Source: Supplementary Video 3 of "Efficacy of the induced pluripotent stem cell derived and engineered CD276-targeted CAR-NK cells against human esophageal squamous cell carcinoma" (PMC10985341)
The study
The authors make natural killer (NK) cells from human induced pluripotent stem cells (iPSCs) engineered to carry a chimeric antigen receptor (CAR) against CD276, a cell-surface protein, and test them on human esophageal squamous cell carcinoma (ESCC) in patient-derived organoids, primary cancer cells, a cell line and mice.

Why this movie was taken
It shows the co-culture of CD276-targeted CAR-NK cells with primary ESCC cells grown from a patient's surgically removed tumour. Single field, transmitted light, with no fluorescent marker described; colour reports no molecule. The frames do not label which cells are cancer cells and which are NK cells. Printed on the frames: 10X and a 100 µm scale bar. No clock is printed, and the frame interval, total duration, patient and cell ratio are not stated for this movie (a related plate assay used one NK cell per two ESCC cells for 12 h). No control condition is shown in this file.

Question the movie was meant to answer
How do the cells in this co-culture look and behave over time, and does their shape, attachment, position or number change?

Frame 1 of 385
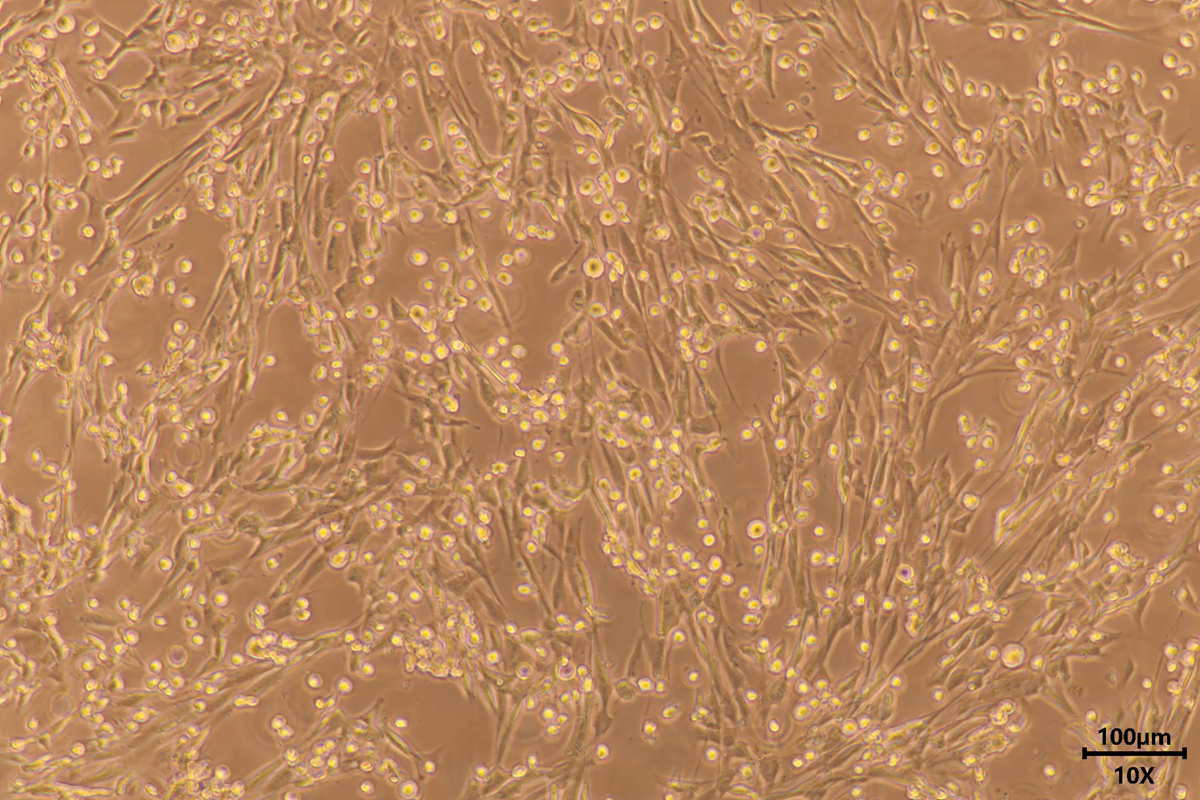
This co-culture sets a killer against an anchored target. Primary ESCC cells grip the dish through adhesions and keep a stretched shape with their actin skeleton, while NK cells grow in suspension and crawl over them. From other work, a CAR that binds CD276 makes the NK cell form a tight synapse and release perforin and granzymes, which trigger caspases. A dying target then typically retracts, rounds, blebs and detaches. The movie can show those shape and attachment changes, but not CAR binding itself, and without a control it cannot separate CAR-driven killing from the NK cells' natural killing.

At the start, the adherent population is largely intact: long, thin, spread cells lie side by side in aligned bundles, with bare substrate between them. Their spindle shape would fit mesenchymal-like tumour cells, but tumour fibroblasts carried over from the surgical sample could look the same. Hundreds of round, phase-bright cells, mostly about 10–15 µm across, sit over the bundles and in the gaps, singly or in clusters. Most are probably NK cells, although some, especially the larger ones, could be rounded, dividing or already dying adherent cells. Many touch spread cells, but contact alone does not show engagement or killing.

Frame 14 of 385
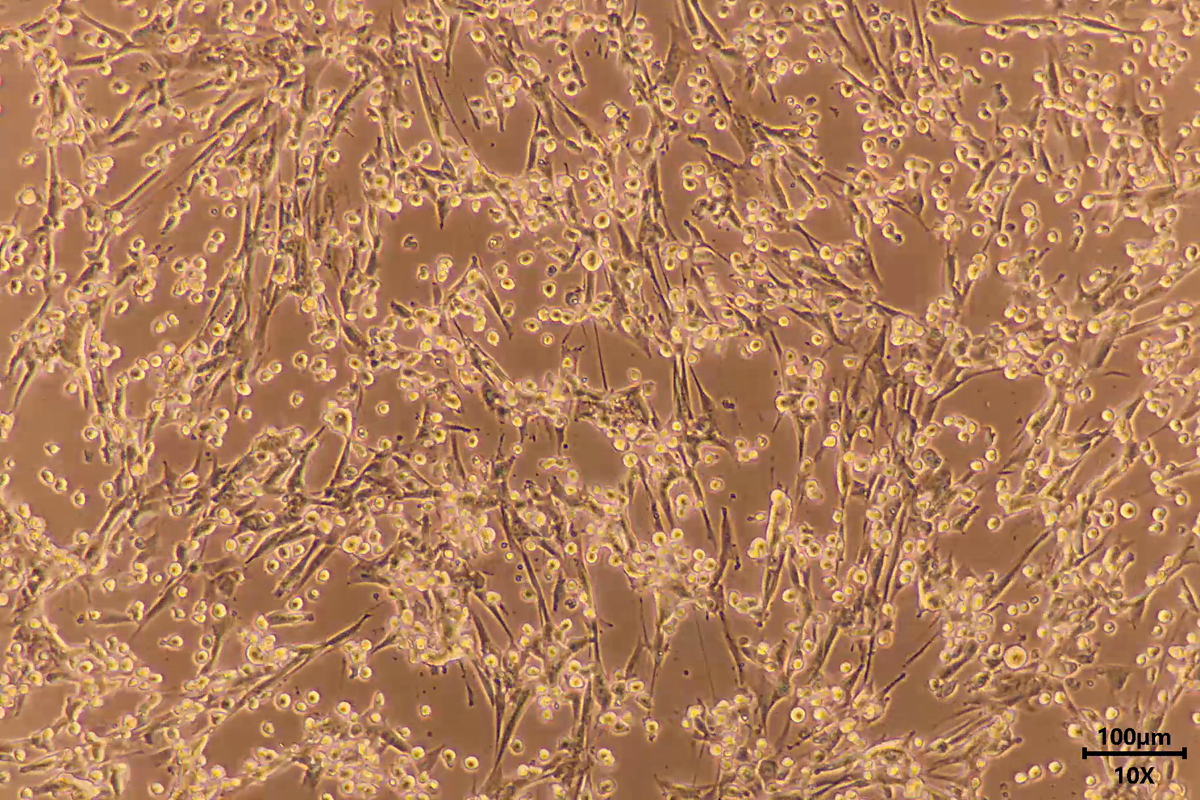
The adherent layer is starting to pull in while the small round cells, probably NK cells, gather on it. Scattered early on, by now they are packed into clumps along the bundles, leaving fewer loners between them. Motile NK cells probably stop where they meet adhesive targets, and activated NK cells also stick to one another, so a clump is not proof of synapses.

Beneath and beside the clumps, bundles are splitting into narrower, separate strands and bare gaps are widening, step by step rather than in one jump. Some cells leave hair-thin straight threads across the gaps, probably retraction fibres still anchored where the cell edge withdrew. One elongated cell shortens into a thick, bright, blunt-ended body, as expected when actomyosin tension outlasts failing adhesions. This fits early cytotoxic injury, but ordinary contraction or migration could contribute; most spindle cells remain attached. Refocusing after the first frame explains much of the sharper, darker outlines, but not the lost coverage.

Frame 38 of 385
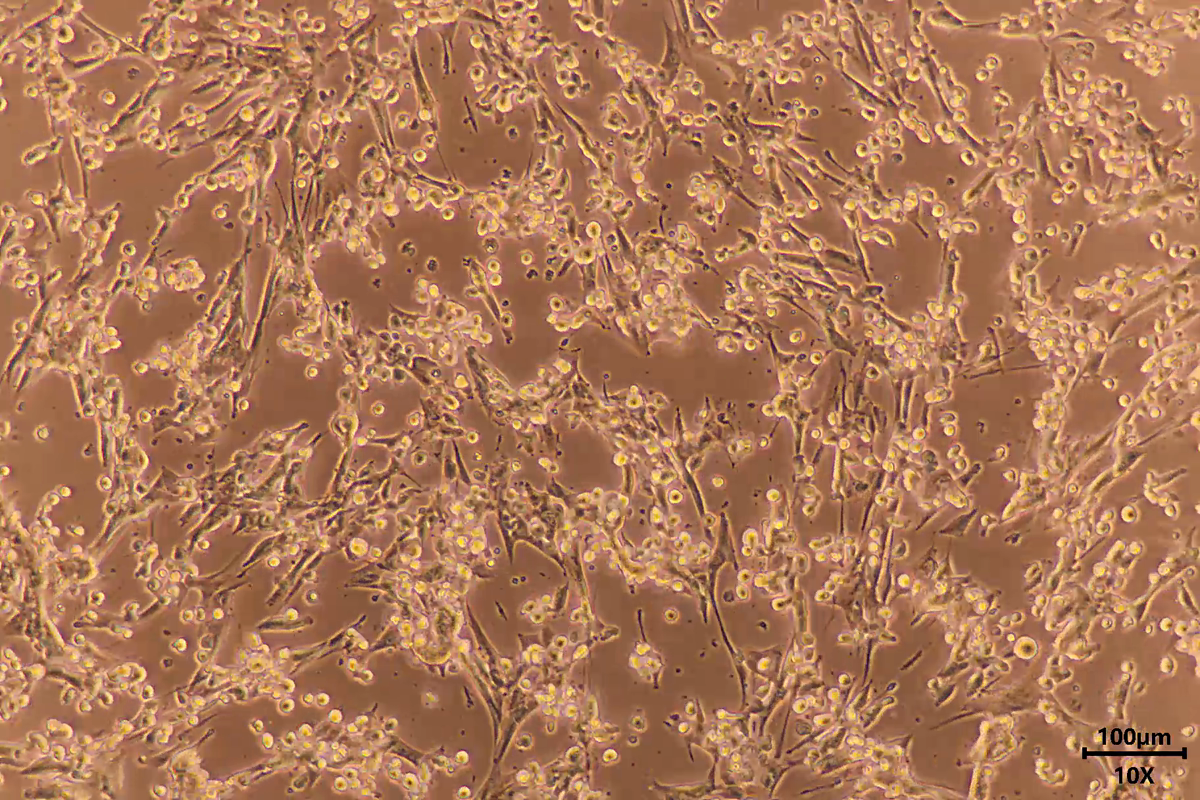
The adherent sheet is losing its continuity: tension in the spindle cells now seems to exceed their grip, so the sheet is pulling into separate islands and cords. In the centre, strands that bridged neighbouring bundles withdraw first, joining small gaps into one broad clearing. A hair-thin thread persists there longer, then shortens and disappears, as expected if a last retraction fibre lets go. In the clearing below the central band, a spindle first loses its arm to the cells above and stands alone beside a neighbour. Round cells then gather over both within a few frames, so that only the spindle's two thin ends still show, while the neighbour has retracted or is hidden beneath them.

The round cells, probably mostly NK cells, pack more tightly onto the shrinking strands, and few remain in the clearings. Some of this crowding is passive, since retracting cells carry their riders with them. A few round cells in a clearing have turned dark and granular, suggesting damage or death, but they could be tumour or NK cells.

Gradual retraction at many clumps strengthens the case for cytotoxic injury, though contraction alone remains possible and many spindle cells stay attached.

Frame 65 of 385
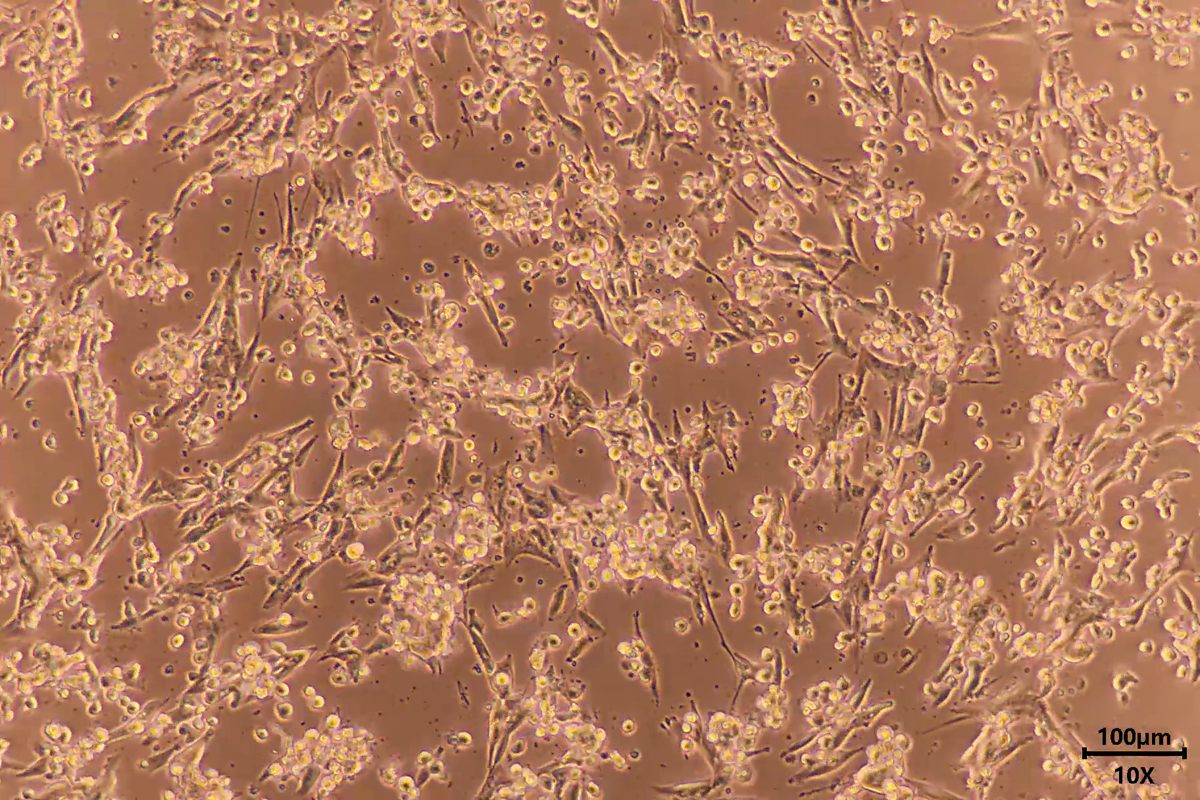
The adherent network is breaking into compact knots as spindle cells lose their connections and the round cells on them, probably mostly NK cells, draw together. Below the central band, a loosely loaded strand condenses into a dense ball of round cells, and a nearby linking strand parts, leaving short, separate spindle cells. A long tethered cell thins to a narrow tail behind a thicker body, consistent with its contents retracting while its far end still grips.

NK–NK adhesion and pulling by the cells underneath could both build these knots, which now hide the targets, so death inside them cannot be judged. More small dark bodies lie in the clearings, suggesting accumulating damaged cells or debris of either type.

The lone spindle that round cells had covered shows more of its body again as they shift along it, and its lower end reaches about 15 µm farther, giving a two-ended cell roughly 90 µm long. It can still spread, so NK contact is not promptly lethal everywhere, and some loss of reach is reversible.

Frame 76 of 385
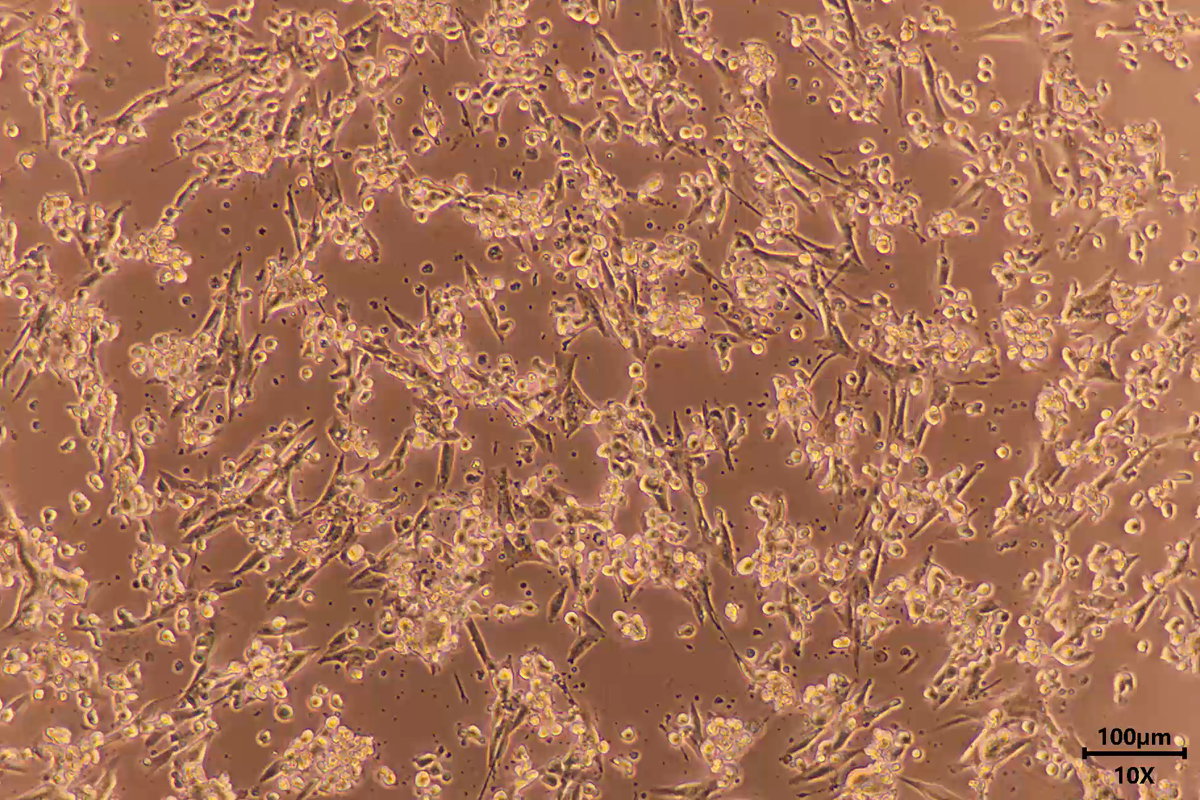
Adhesion failure can be sudden in single cells, even while the network shrinks gradually. The isolated two-ended spindle below the central band first holds its shape. Its lower end then lets go between consecutive frames, its body recoils toward the upper anchor, and the upper tail goes almost at once. What remains is a compact cluster of bright, round cells that does not spread again here. This suggests that its last anchors let go and stored actomyosin tension pulled the cell in under its riders. Its collapse fits cytotoxic injury after NK contact, but its body is now hard to tell from the cells around it, so death is not shown.

In the central band, an opening keeps its area but becomes rounder and more enclosed: a thin process extends along its upper edge, and a neighbouring spread cell is drawn into a smooth concave edge between its attachments, as expected for a cell under tension.

The nearby knot is not fixed: its dense ball loosens and reshapes toward the band, so the round cells, probably mostly NK cells, stay mobile. Many spindles, including the long-tailed one, still hold on, so susceptibility or timing varies between cells.

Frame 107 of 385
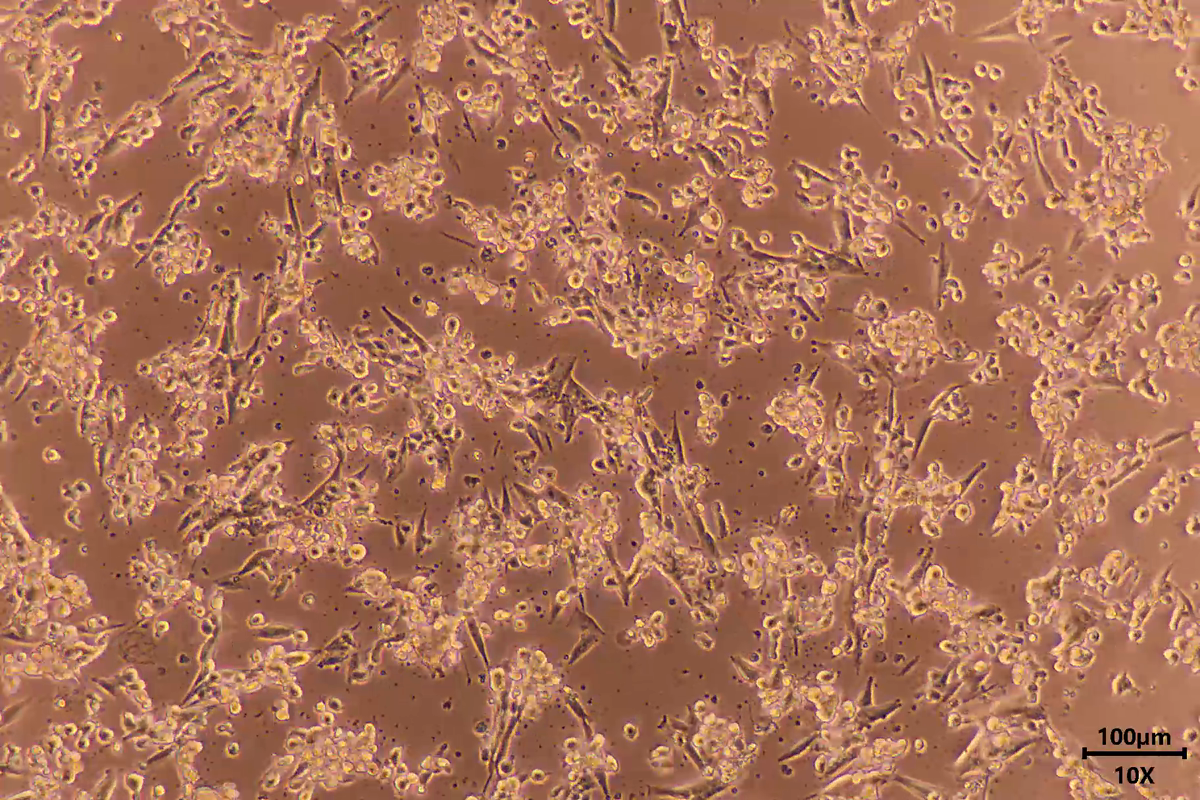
Adhesion failure is now spreading through what remained of the connected network, and some spread cells may be breaking up. Above the centre, long parallel spindles that linked neighbouring bundles withdraw into separate round-cell knots. In the central band, the bridge beside the rounded opening parts, merging it with the next clearing; the concave cell next to it becomes angular but stays spread, so losing a neighbour does not by itself make a cell collapse. The long-tailed cell no longer reaches across its clearing.

A lone spindle with a few attached round cells shortens stepwise until only a small bright clump is recognisable. This repeats the earlier collapse, so NK contact followed by retraction is recurring, though its fate inside the clump is hidden.

Among the clumps just above the central band, where round cells and spindles had been packed, scattered dark granules build up over the second half of the interval into a granular patch. It may be fragments of a dying cell, which would support killing more than contraction alone, but trapped debris could look the same.

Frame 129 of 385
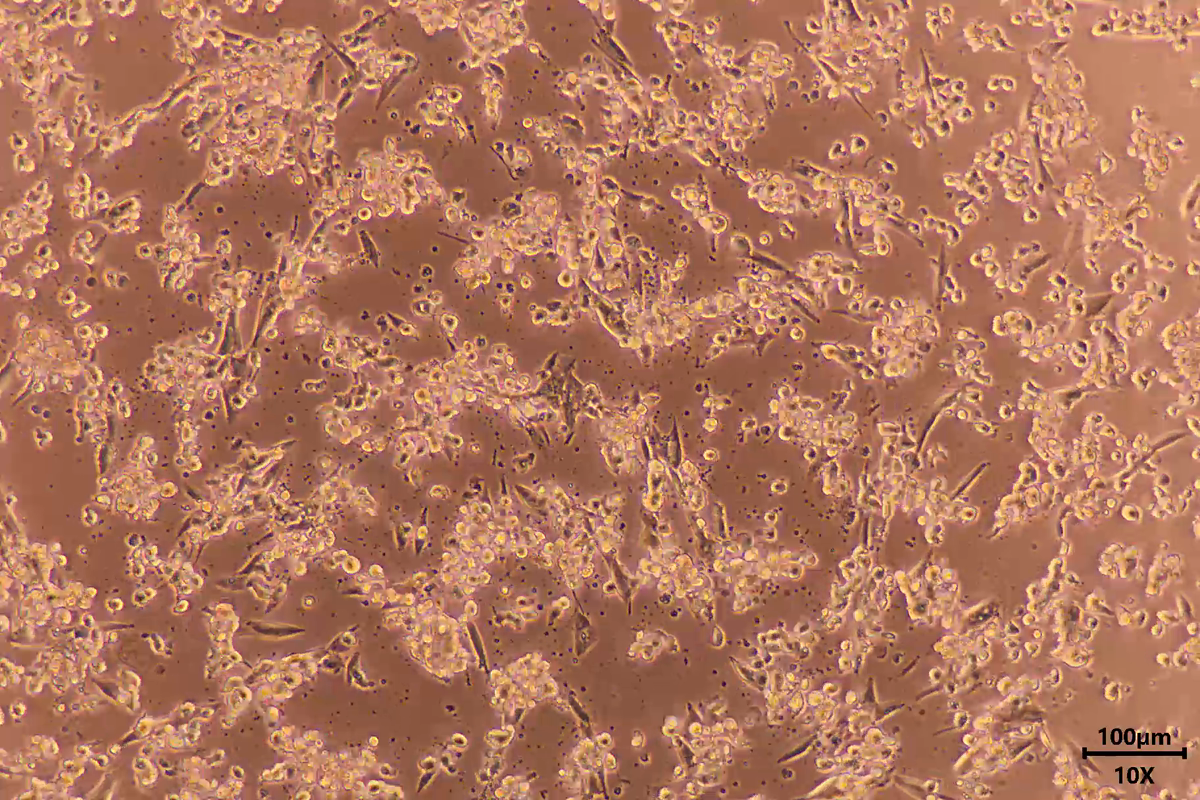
The system is shifting from breaking strands to gathering cells: round cells, probably mostly NK cells, merge into larger masses as the spindles beneath lose reach. Below the central band, separate knots fuse stepwise into one nearly continuous heap, while the parallel spindles feeding into it shorten and a forked cell at its edge narrows to a single point. Contracting targets and NK–NK adhesion could both drive this. A loose column of round cells in the nearby clearing thins to a few singles, so unanchored contacts remain reversible.

The dark granular patch does not stay compact: it opens into a gap holding scattered granules and a dull, rounded body, then round cells partly cover it again. Loose fragments are now likelier than an intact cell, and more specks lie in the clearings, which supports some death, but whether tumour or NK cells died is unclear.

The angular cell and several bare spindles still hold on, so loss of adhesion remains uneven.

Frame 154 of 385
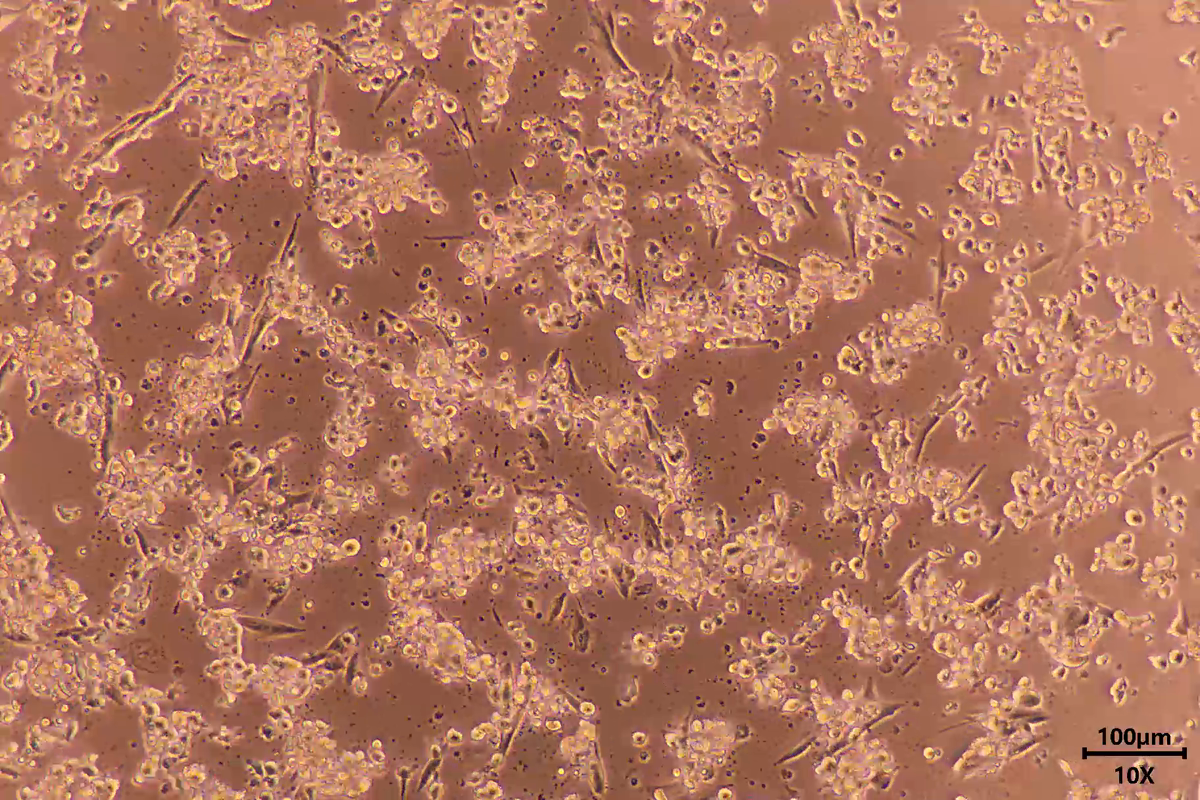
Loss of spread area continues, but some adherent cells are lengthening at the same time, so the culture is not simply collapsing. In the central band, the dark angular cell that had resisted narrows quickly to a pointed spindle, then changes little as round cells, probably mostly NK cells, close around it and bridge the clumps on either side. It has lost footprint but keeps an anchored tip, so this is partial retraction, not demonstrated death. Below, two clumps fuse into a diagonal cord as the dark spindle between them shortens or is buried.

In the upper left, by contrast, a strand reaches farther into its clearing and ends up longer and barer, while thin spindles nearby also extend beyond their clumps. Migration or renewed spreading is likely, although pulling by the clumps or departing riders exposing hidden lengths could contribute. These cells may be less susceptible, not yet engaged, or carried-over fibroblasts. Uneven sensitivity therefore fits better than uniform killing.

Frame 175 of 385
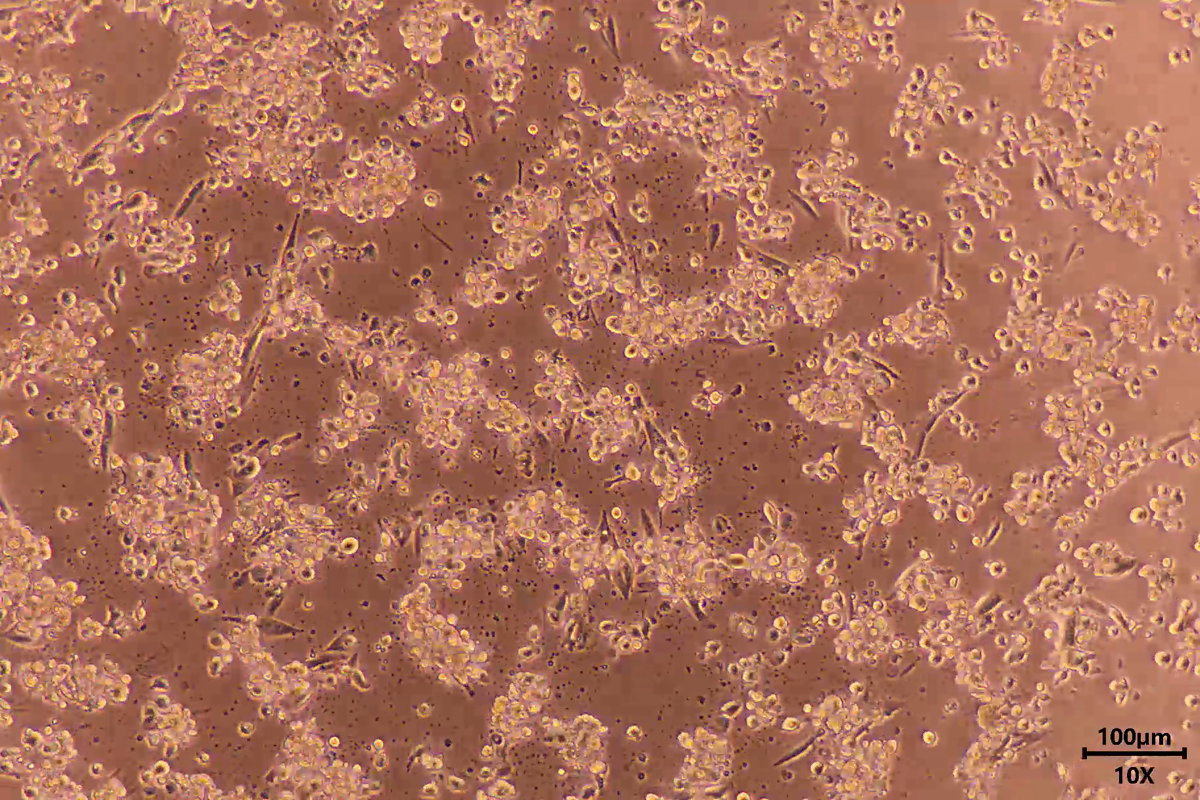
Gathering now gives way to compaction: long shared masses pull into denser, separate heaps, as expected when cell–cell adhesion and tension outlast the links between clumps. Left of centre, loose network rounds into a broad compact heap, and below the central band the recently formed diagonal cord parts into two. The earlier fusion there was therefore temporary, not steady merging. Round cells, probably mostly NK cells, may simply be regrouping as the stretched cells beneath them give way.

On the central band, the tips of two pointed spindles disappear fairly quickly, leaving a compact cluster sprinkled with dark granules. Retraction under NK cells is likely, though burial could also hide them. More granules gather around thinning parts of the band, consistent with accumulating death debris, but they do not identify which cell type died.

Several spindles remain anchored, including a long curved one to the right and others newly exposed between heaps, so sensitivity or engagement still varies.

